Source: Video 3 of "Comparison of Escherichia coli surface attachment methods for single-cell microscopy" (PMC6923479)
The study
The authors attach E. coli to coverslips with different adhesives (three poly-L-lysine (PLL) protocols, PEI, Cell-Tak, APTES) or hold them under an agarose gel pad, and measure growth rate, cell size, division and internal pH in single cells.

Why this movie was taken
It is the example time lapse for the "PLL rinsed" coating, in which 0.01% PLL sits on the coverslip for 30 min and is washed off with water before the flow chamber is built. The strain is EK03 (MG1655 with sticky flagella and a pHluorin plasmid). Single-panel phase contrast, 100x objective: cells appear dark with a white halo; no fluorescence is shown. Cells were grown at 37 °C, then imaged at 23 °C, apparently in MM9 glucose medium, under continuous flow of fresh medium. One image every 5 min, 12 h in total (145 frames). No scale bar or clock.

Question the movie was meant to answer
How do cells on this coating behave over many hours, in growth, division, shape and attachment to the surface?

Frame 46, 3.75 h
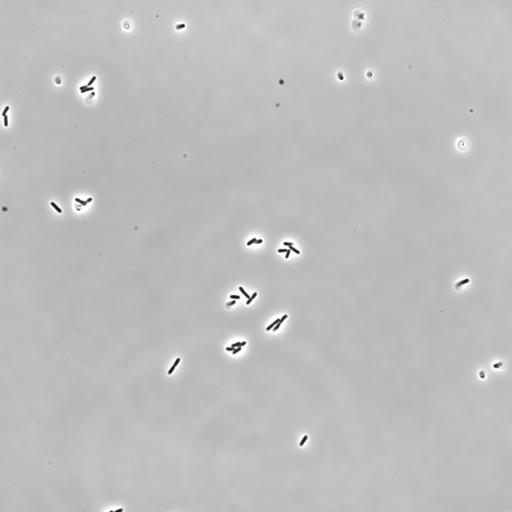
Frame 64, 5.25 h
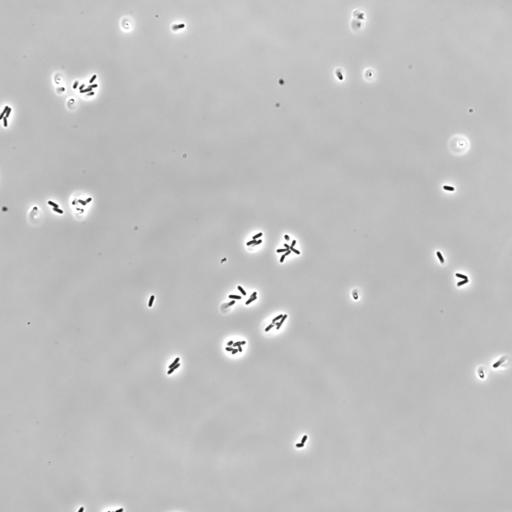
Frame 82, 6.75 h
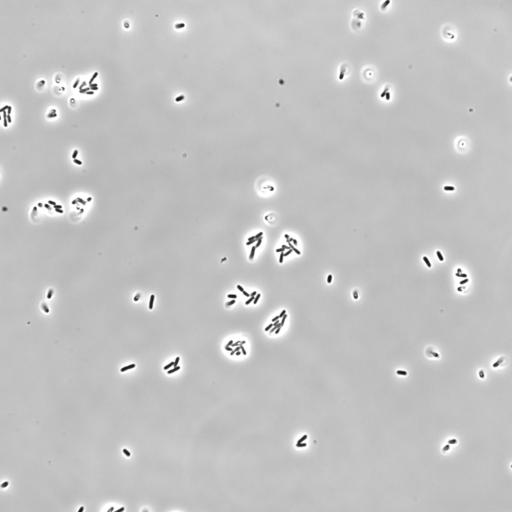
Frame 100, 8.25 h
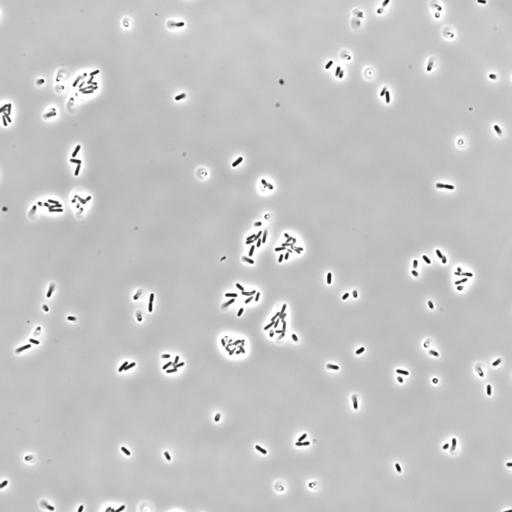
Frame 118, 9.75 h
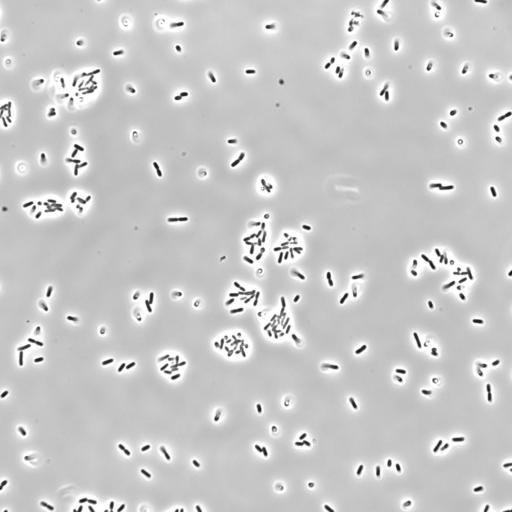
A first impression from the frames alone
Recaptured daughters seem to land on one preferred side of their probable mother, along the axis of the drift streaks. Seen: new cells often appear a few cell lengths to the left of a raised or shedding cell, at nearly the same height. The upper-edge stub shortens between 2.75 and 3.00 h and a new end-on cell sits level with it on that side by 3.08 h. It shortens again by 8.33 h and another appears on that side by 8.50 h. The end-on cell at upper right-centre (present 2.67 h) has such a neighbour by 3.08 h, and the tilted cell at the lower right edge has one by 2.67 h. At lower left, a V-shaped pair at 8.83 h becomes three short rods at 9.25 h, with the extra one on the same side. When the long notched lander loses its left half after 9.75 h, a short rod lies farther along that side by 9.92 h. The transient streaks are elongated along the same axis. Inference: shed daughters are carried downstream and quickly re-stick, so much apparent immigration is local dispersal. The notes mention possible recapture but not a direction. Not every loss fits: the 5.58 h loss has no obvious partner, and a cell can arrive elsewhere. I noticed the pattern after the fact.

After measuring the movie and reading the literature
Shed bacteria often re-stick to one side
When an attached E. coli cell loses a neighbour or daughter, a new cell appears to its left within the same five minutes more often than chance, as expected if slow flow carries shed cells a short way before they stick again, although the flow direction is not published.

Three limits come first. The flow direction is not published, no hop is seen at 5-min sampling, and the gel-pad control was not opened. A possible independent flow vane, the blurred ends of tilted cells, did not agree with landing side across movies. Flow as the cause therefore remains inference.

The observation itself holds in this movie. At the upper edge a stub shortens and an end-on cell appears level with it on the left between the same two frames (35-36), and again at 100-101; the end-on cell at upper right-centre and the lower-left V pair do likewise. One cited example, the lower-right neighbour at 2.67 h, has no clear loss.

I then marked landings and losses automatically. Of 216 landings, 20 lay left of a same-interval loss at the same height, 25-200 px away, and 5 lay right; time shifts predict 6.0 and 4.9. One frame earlier gave 5/6 and one later 7/6. Including shorter distances the counts are 26 and 7. There is no excess beyond 200 px. Looking unblinded at 23 pairs, I find about 14 convincing to the left and 2 to the right. A few other directions were also nominally raised, less strongly than left.

The bias is clear in MOESM3 (20/3), modest in MOESM2 (12/6), and present in MOESM6 (20/13), where right-going pairs are raised too. PEI is inconclusive (4/0). APTES runs the other way (14/22). Its flow may have been reversed, but that is a guess.

The likeliest cause is passive. The paper reports steady flow and daughters detaching because of it. From its channel size I infer 1-3 um/s near the wall, so a shed cell could travel 5-25 um in seconds and stick. Pivoting explains some of the shortest pairs but not those beyond a cell length. The first reader's wider claim, that much immigration is local, is not supported: only 6-9% of landings here are attributable, though losses inside clusters are missed.

All four figures and the supplement text were checked; I found shedding reported and no recapture. Yet the phenomenon is already known in E. coli: PMC11263347 reports that at 7 per s most detached cells reattach at once 5-10 um away, and at higher shear downstream of colonies. What is left is a directional count on imaging coatings, and a caution for lineage work.

By file numbering the movie is probably SI-Video 4, PLL air-dried (a check and the file list).

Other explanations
1. Chance alignment in a filling field: rejected for the excess (20/5 against 6.0/4.9), though it predicts about 6 of the 20 left pairs. 
2. Pivoting, tilting or division in place: contributes within 25 px (5/2 in main; APTES 11/11, MOESM6 13/6) and probably explains nos. 2, 5, 7; excess persists beyond a cell length (25-60 px: 7/1, null 1.3/1.2; 60-120 px: 8/2, null 1.9/1.7). About 7% as the main cause. 
3. Stage drift or focus jump: corrected drift was vertical; displacements are horizontal; frames 27-29 and 37 excluded; residents stay put. About 1%. 
4. Active movement along the surface: not excluded by tracking, disfavoured by the sticky-flagella strain and one-sidedness; about 4%. 
5. A passing cell knocks one off and sticks nearby: about 3%.

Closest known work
PMC11263347 (Nat Commun 2024, opened): E. coli growing in a microchannel at shear 7-116 per s. At 7 per s 'the vast majority of bacteria that detached from the surface reattached immediately after', 5-10 um away; at 72 per s 40% reattached, 'exclusively at the tail of the colonies along the flow direction'. SAME: species, low shear, prompt short-range reattachment, downstream bias. DIFFERENT: adhesive-coated coverslips, sticky-flagella strain, lower estimated shear, 5-min frames, unknown flow direction. LEFT AS NEW: only a time-shift count of one-sided recapture (14-20 of 216) on common imaging coatings. 
PMC13534694 (not opened, abstract): flow fragments STEC chains, releasing viable clumps; different mechanism. 
PMC7275075 and PMC12802323 (not opened, abstracts): flow sets where bacteria attach or leave; not shed cells landing nearby.

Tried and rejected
Stricter detector: 117 landings, 7 left against 1 right; same direction, less power. Blurred ends of tilted cells as flow vane: inconsistent across movies. 200-500 px: no excess in main, although MOESM2 gave 12/6 against 3.7/4.8, unexplained. MOESM3 one frame before: 7/1, slightly one-sided without a same-interval loss. Landing-triggered loss maps: loss to the right of landings in main, MOESM3, MOESM2 and MOESM6, but a ring in APTES, consistent with pivoting. My first impression that pair 17 was unconvincing was wrong on the enlarged view: it is a likely right-going case. The perpendicular SD of 4.9 px is limited by the search strip and is not used as evidence of narrow spread.

